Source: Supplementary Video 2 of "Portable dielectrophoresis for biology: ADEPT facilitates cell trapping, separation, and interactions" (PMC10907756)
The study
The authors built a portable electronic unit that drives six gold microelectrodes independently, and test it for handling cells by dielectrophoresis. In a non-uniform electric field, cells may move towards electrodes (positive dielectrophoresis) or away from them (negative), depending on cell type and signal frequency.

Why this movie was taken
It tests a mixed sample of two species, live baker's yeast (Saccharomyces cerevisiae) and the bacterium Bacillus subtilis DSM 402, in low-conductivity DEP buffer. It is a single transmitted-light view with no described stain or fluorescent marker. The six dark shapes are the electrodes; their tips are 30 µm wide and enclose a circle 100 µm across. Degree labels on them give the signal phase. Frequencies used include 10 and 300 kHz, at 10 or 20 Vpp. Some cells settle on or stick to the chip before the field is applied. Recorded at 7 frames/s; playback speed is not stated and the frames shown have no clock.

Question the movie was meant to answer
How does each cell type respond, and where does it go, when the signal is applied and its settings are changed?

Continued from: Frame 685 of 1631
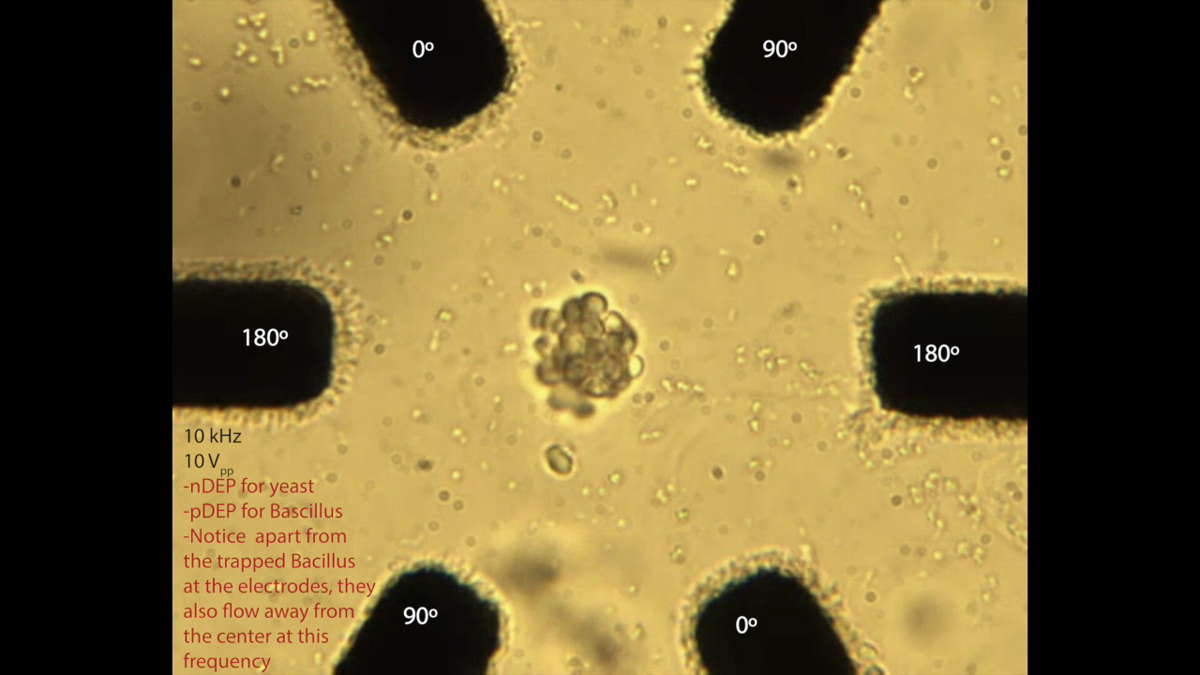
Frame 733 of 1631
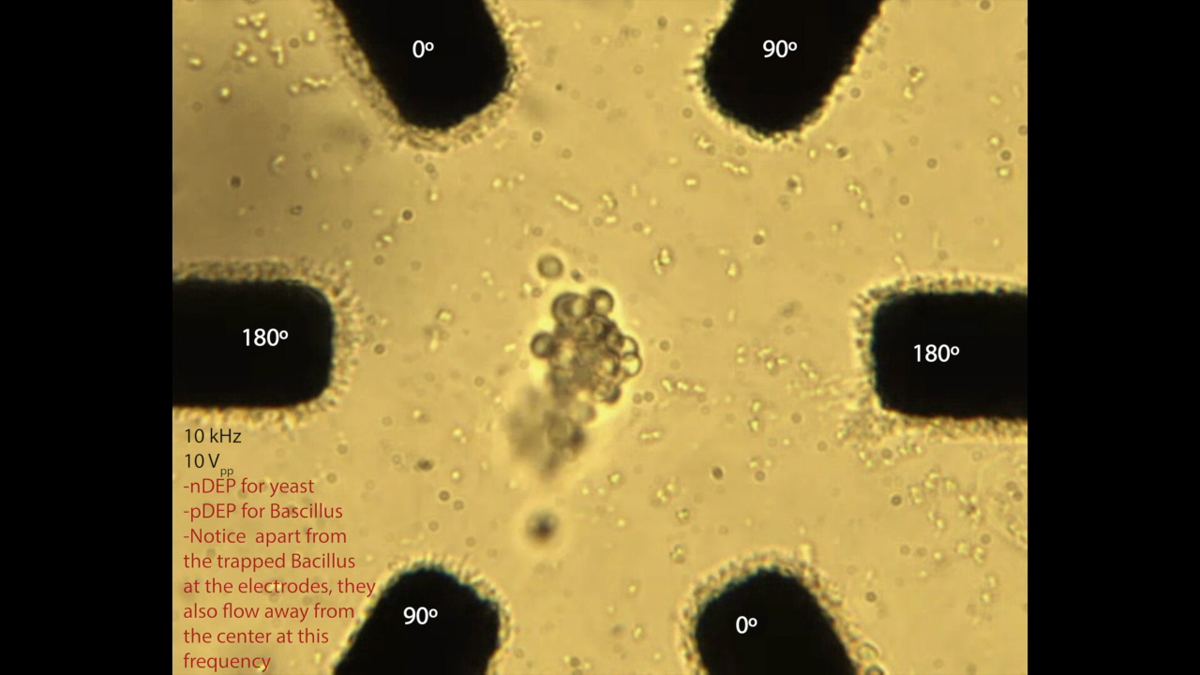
The central field minimum is now drawing in yeast as a multicellular clump, not only one by one. The clump that lingered near the lower-left tip moves between the two lower electrodes, then heads inward at one to two cell lengths per eight frames. It compacts, sharpens and overlaps the pile's underside, so it has probably sunk toward the chip, though fusion with the pile is not yet clear. Force grows with volume if the cells respond as one body, but inward flow could have delivered it too.

A single yeast above the pile hovers, then moves in late and comes into focus. The lone yeast below edges to the pile's rim before the clump covers it, while another blurred yeast trails behind. It goes on turning the same way but more slowly from about frame 700, as neighbours and the incoming clump crowd it.

The bacterial fringe and adhered rods do not visibly change.

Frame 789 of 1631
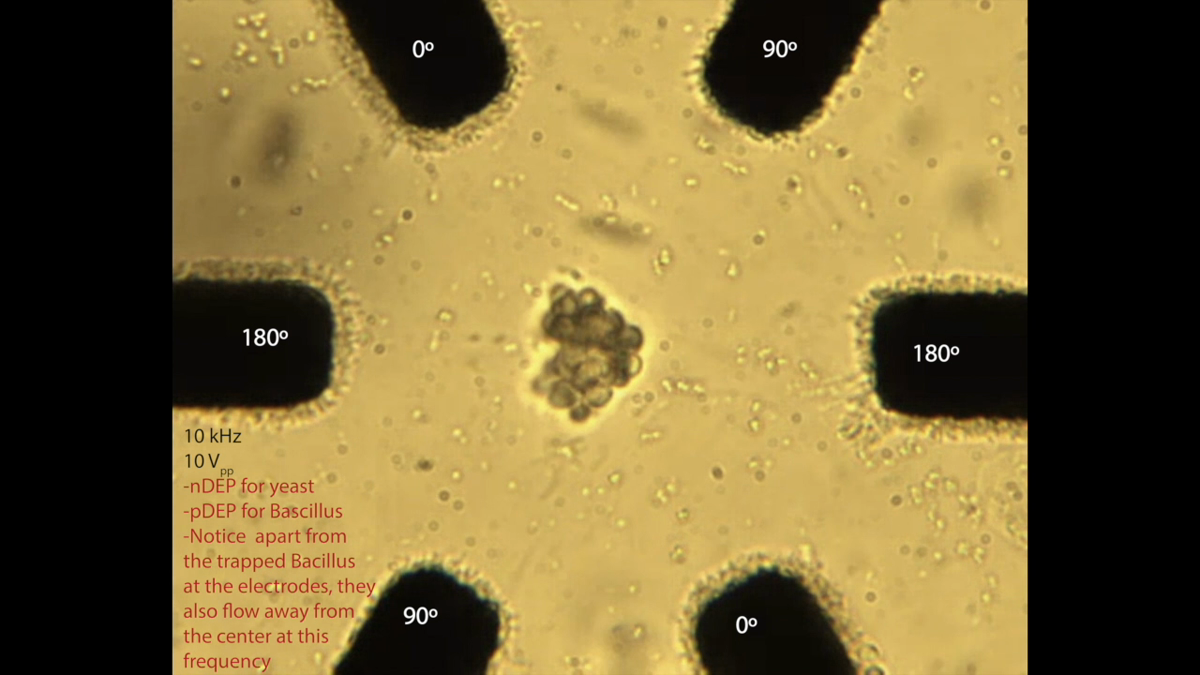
The central field minimum has now absorbed the yeast clump, settling the fusion I left open at frame 733. Its cells come into focus and join the pile's underside within about 20 frames. They then rearrange more slowly: a protruding lower cell tucks in, and the two parts draw into a shorter, rounder cluster. The yeast hovering above also joins, so repulsion probably keeps squeezing cells that remain mobile.

Capture still depends on position and height. The trailing blurred yeast apparently moves back outward toward the lower-left tip and is lost from view. Later, two blurred yeast near the right electrode probably pass above the pile at about six cell lengths in nine frames, smearing along their path without turning inward. They are probably high up, where flow outruns the weak repulsion.

Faint streaks point roughly radially to the right of and below the pile, probably fast *B. subtilis* rods. Their alignment fits the captioned outward flow, but direction remains unresolved. The bacterial fringe and adhered rods do not clearly change.

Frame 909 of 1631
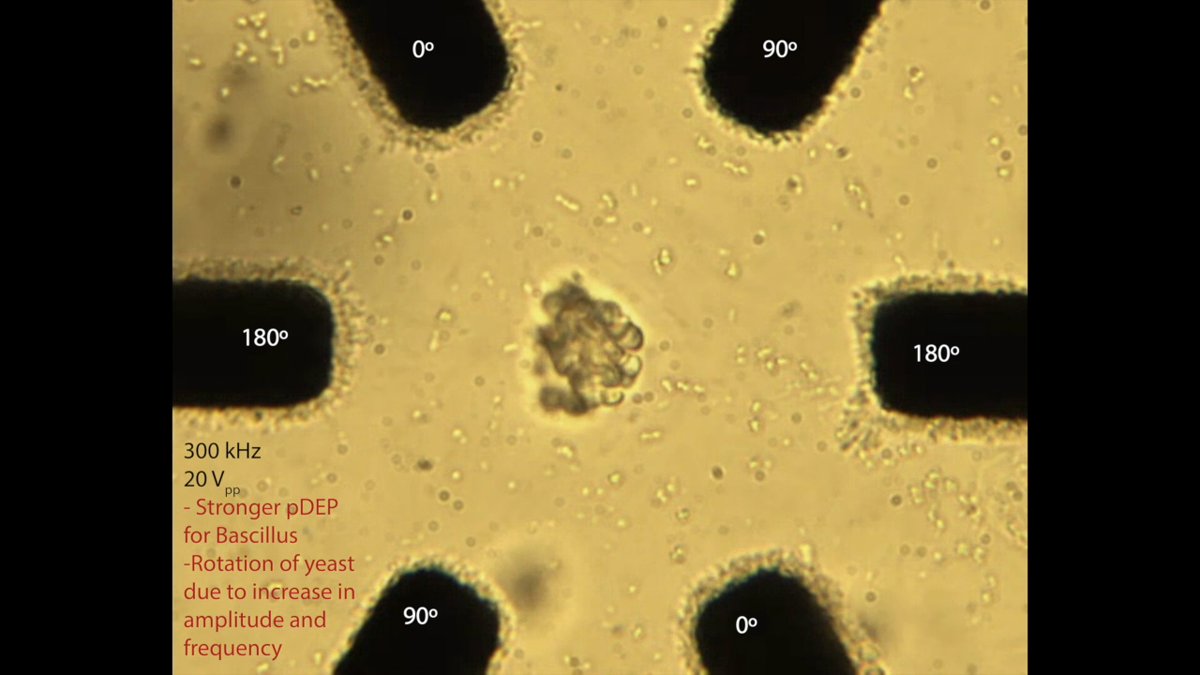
The repulsion trap keeps the yeast pile centred while its cells go on rearranging, and it captures one more late arrival. A blurred yeast appears beside the notch in the pile's left side, hovers about a cell length off, then is no longer separate, probably having joined the rim as the pile rounds up. A larger out-of-focus yeast clump between the lower electrodes drifts toward the lower-left tip instead, as expected if it is high up and carried by flow.

By the end the labels read 300 kHz and 20 Vpp. Doubling the voltage quadruples dielectrophoretic force if polarisability is unchanged, but higher frequency also lets more field cross the yeast membrane, weakening repulsion. The pile has not dispersed, and the captioned rotation cannot be judged yet; its newly blurred lower-left cells may be lifting or turning, or simply reshuffling. The faint bacterial streaks look sparser, perhaps because electroosmosis weakens at higher frequency. The *B. subtilis* fringe is not clearly thicker, and adhered rods stay fixed.

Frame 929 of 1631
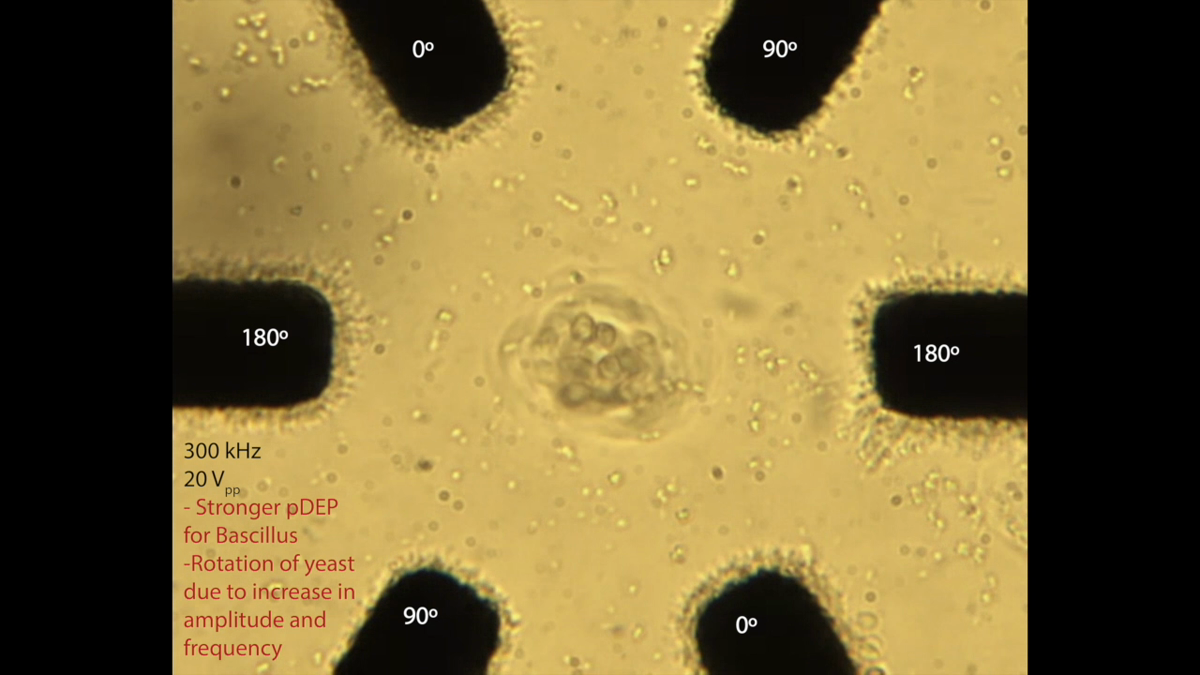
The yeast pile now spins, and its cells circle the centre instead of only trading places. Within three frames of the last view its edges smear into concentric arcs, while the right-hand rim cell stays fairly sharp at first; soon the arcs run right round and form a faint halo wider than the original pile. The field therefore still confines the yeast but drives them sideways too. If the phases step around the ring as labelled, a rotating or travelling field could torque the cells' lagging induced dipoles; however, the authors' revised version of this recording labels only 0° and 180°, which would give no phase stepping. A fluid swirl is the main alternative: in rotating fields at megahertz frequencies, heating can drive a horizontal vortex at the centre (PMC6190253). The sense of rotation is unresolved. Adhered rods stay fixed and visible as the halo sweeps over them, so some yeast probably circle above the chip.

A blurred yeast leaves the right electrode's upper corner and moves about four cell lengths inward, suggesting repulsion persists, though flow could carry it. The clump between the lower electrodes drifts outward and is lost.

The *B. subtilis* fringe forms clearer radial bristles, notably at the right electrode's lower corner, consistent with stronger attraction and rods chaining along the field.

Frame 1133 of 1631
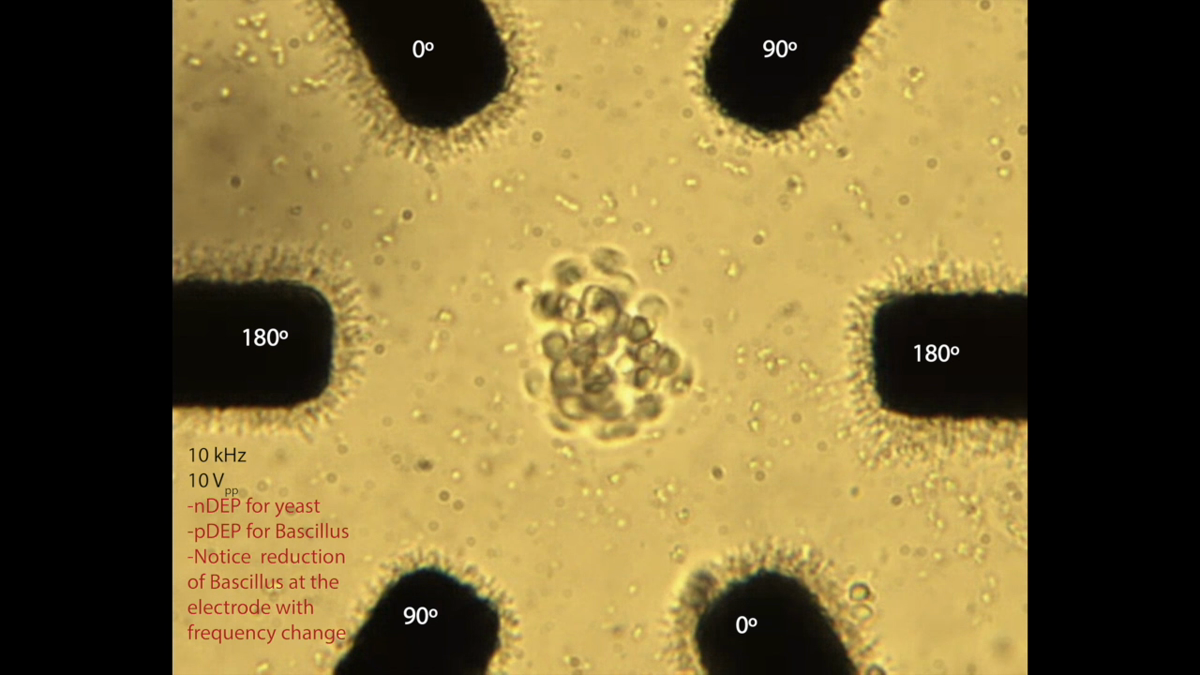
The yeast swirl slows sharply but does not stop, and the trap still holds the pile. The blur gives way to resolvable cells between about frames 934 and 946, well before the label falls to 10 Vpp near frame 971, so the voltage had probably been lowered earlier than labelled. From then on the rim turns steadily anticlockwise at about 8° per three frames (about one turn in 19 s) and the interior at about 6°, so the pile shears instead of turning as a solid. Small bacterium-sized bodies outside the pile circle it in the same sense, so the surrounding fluid probably swirls too. Torque, repulsion and heating all scale with field squared, so half the voltage leaves a quarter of each. The rim is still turning after the label switches to 10 kHz, so the frequency has probably not yet changed.

*B. subtilis* accumulates during this phase: the fringe lengthens into radial bristles at most tips.

Yeast near electrodes behave differently from the pile. Two beside the lower-right electrode creep nearly a cell length toward its tip, and a dark, blurred clump, perhaps yeast, appears on that tip's other flank and stays. Repulsion may be weak or reversed there at 300 kHz, or flow may push them. Adhered rods remain fixed.

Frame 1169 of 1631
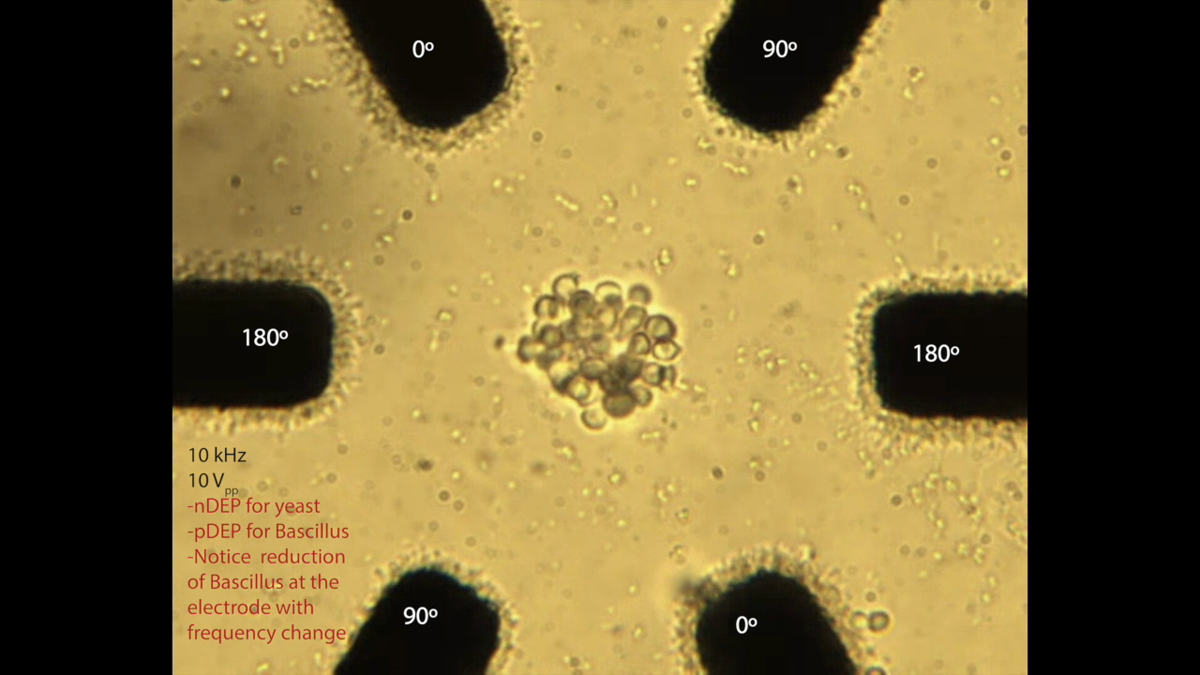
The actual switch to 10 kHz probably comes partway through this interval, about 20 frames after the label, and the two species respond at different speeds. Yeast at the rim still smear into arcs at frame 1144; by 1147 the circulation has stopped, and the cells sharpen, hold their places and draw slightly closer together. The voltage label has not changed, so the loss of swirl follows frequency. Repulsion still confines the yeast, while the sideways drive, whether torque on the cells or fluid swirl, has become too small to carry them round.

The *B. subtilis* bristles shorten more gradually, over about 20 frames, clearly at the right, left and lower-right electrodes and the upper-left tip, leaving a thinner, granular fringe. Their attraction has probably weakened, as polarisability falls or electrode double layers screen more of the field. Electroosmosis could also shear rods away, but chains may partly have collapsed in place.

The dark clump at the lower-right tip blurs and shifts, so it is not firmly adhered as I suggested. A yeast beside that electrode moves about one cell length outward, undoing its creep toward the tip, as restored repulsion would do. Adhered rods stay fixed.

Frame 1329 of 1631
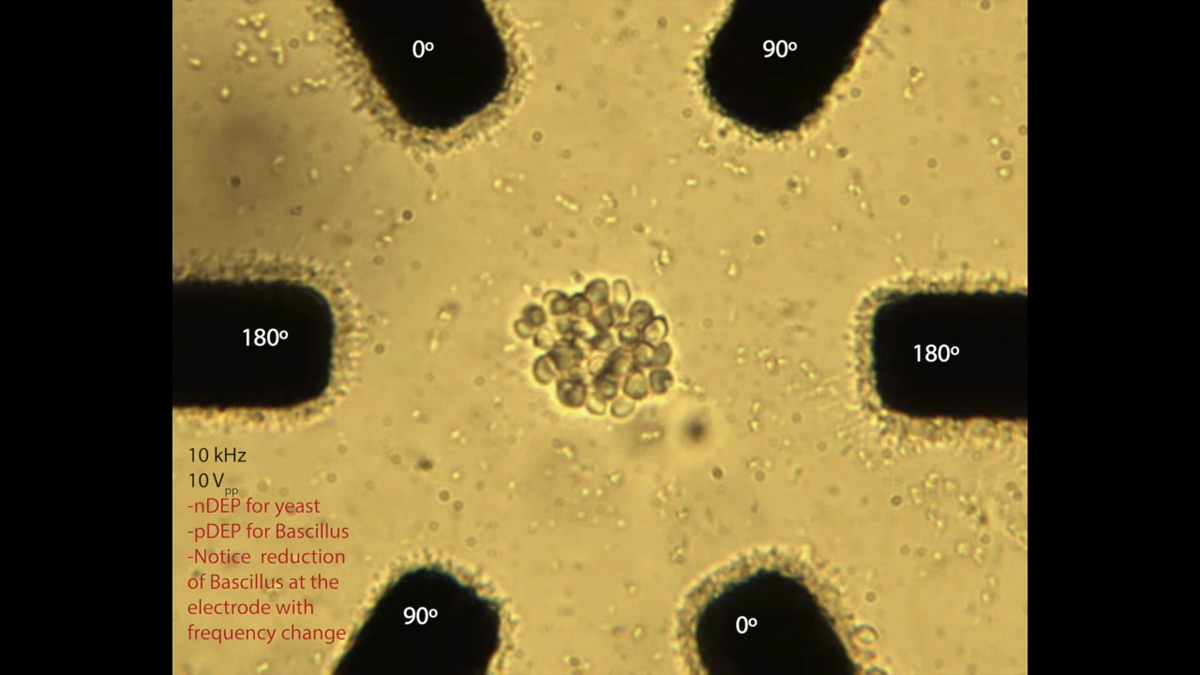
Without the swirl, the yeast relax into a more ordered pile at the field minimum. The cluster starts ragged, with a gap inside and cells overlapping at several heights. It then draws in slightly and rounds up, and many more cells show separate, sharp outlines. Its cells probably sink toward the chip and spread into fewer layers as gentle repulsion squeezes them. Rim cells shift by less than about a cell length between views, so the collective circulation is gone.

Yeast and bacteria now visibly part ways. Small, dark, bacterium-sized bodies stream past the still pile, and most move outward, at roughly 1–2 µm/s. These are probably *B. subtilis*, and their course fits attraction to the electrodes, an outward current, or both.

Yeast recruitment is nearly nil. Diffuse shadows gather beneath the pile from about frame 1276, and a dark, blurred body stands off its lower-right rim at the end, probably yeast high above the chip. The dark clump at the lower-right tip is gone by frame 1196, and the yeast beside that electrode moves farther outward, then disappears.

The shortened *B. subtilis* fringe thins no further, so the frequency change shed or collapsed only part of it; weaker attraction, adhesion or both hold the rest.

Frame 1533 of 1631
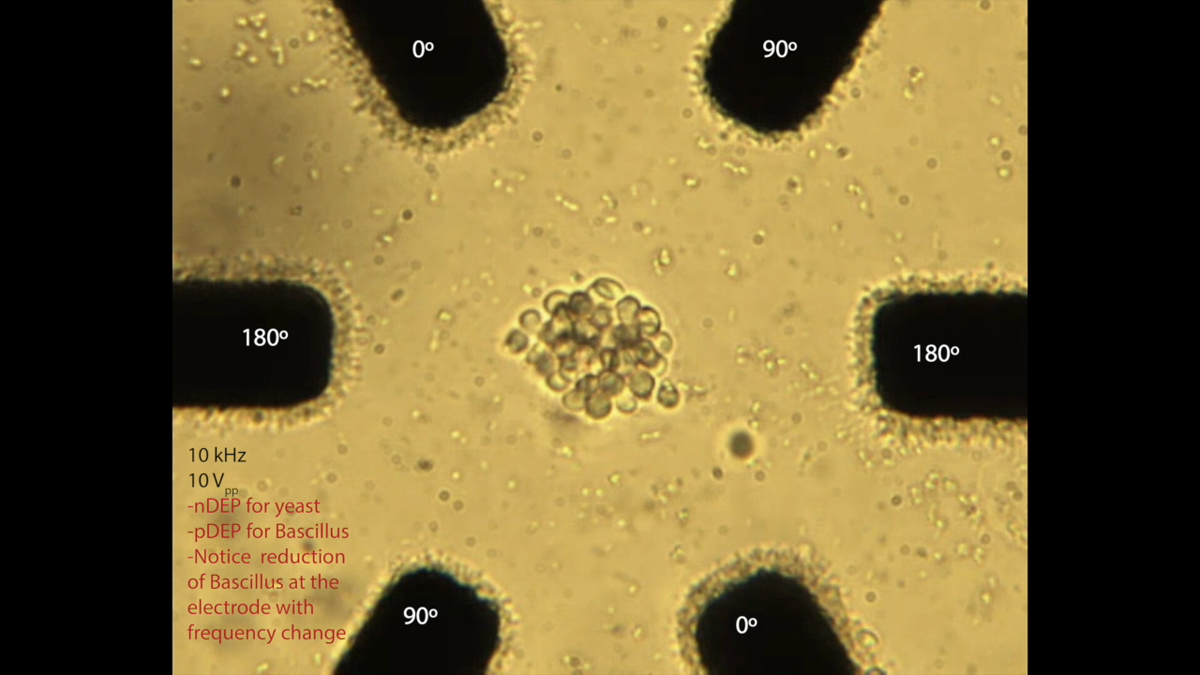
Recruitment has resumed, and the newly caught yeast follow a repeatable route. Near the pile's lower-right side, yeast appear as dark blurs and drift outward by one or two cell lengths while coming into focus. Two then turn back and move in at less than one cell length per 34 frames: one joins the rim by about frame 1499, and the other touches it at the end. A third has just made the same outward drift. On the left, another blurred yeast rises along the rim, sharpens and joins.

These cells are probably sinking from a layer where flow carries them outward to one near the chip, where repulsion pushes them inward. A returning current could do the same. They probably come from the shadows beneath the pile, so my "nearly nil" recruitment was only a lull.

Small, bacterium-sized bodies keep moving mostly outward meanwhile. If flow carries them, it may be the same current that first carries the yeast out.

The pile holds its place, with slow reshuffling and an upper rim cell tipping over. The shortened *B. subtilis* fringe and adhered rods do not clearly change.

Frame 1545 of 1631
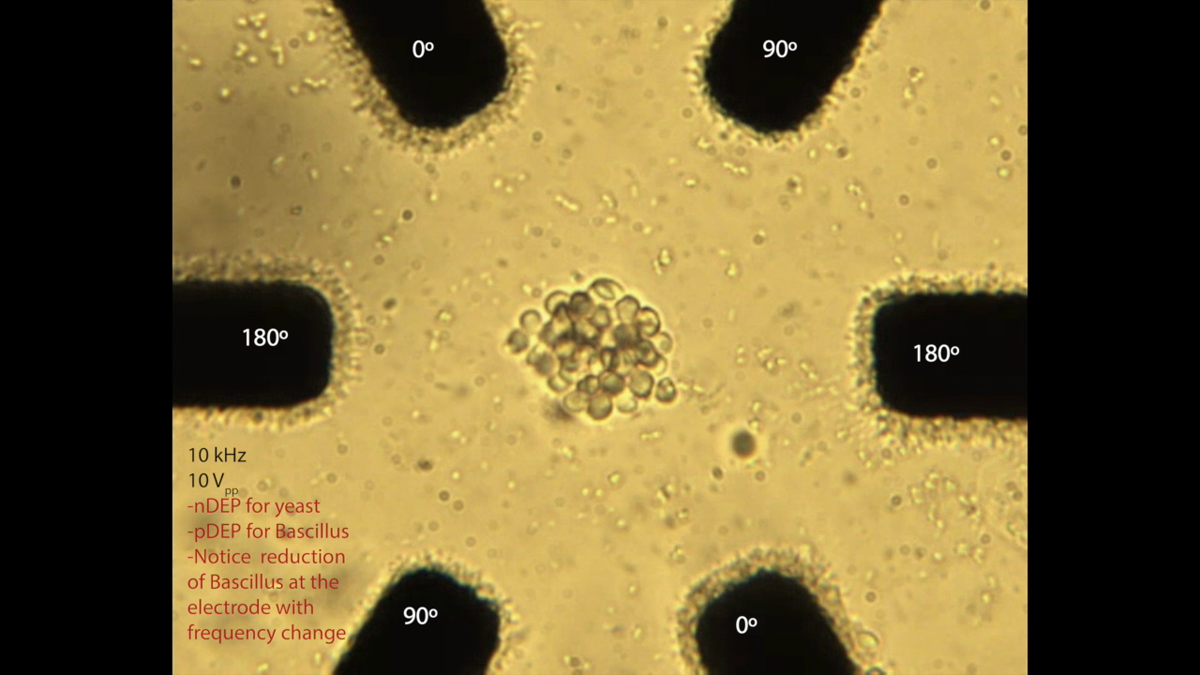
The yeast pile is close to mechanical balance, with repulsion still nudging newcomers inward. The yeast that had just touched the lower-right rim moves in by only about a quarter of a cell length and seats against its neighbours, while the rest of the pile keeps its order. That small step is what a weak force near the field minimum would give.

The third yeast out beyond it creeps slightly farther outward and stays dark and blurred. It has neither sunk into focus nor turned back, so it does not yet test the sink-then-return route I proposed. At the pile's lower-left underside, a shadow becomes somewhat darker, perhaps another yeast descending from the layer above.

A faint, roughly radial streak appears between the left electrode and the pile from about frame 1539. It may be a moving *B. subtilis* rod, but its direction is unresolved. The shortened bacterial fringe and adhered rods do not visibly change.

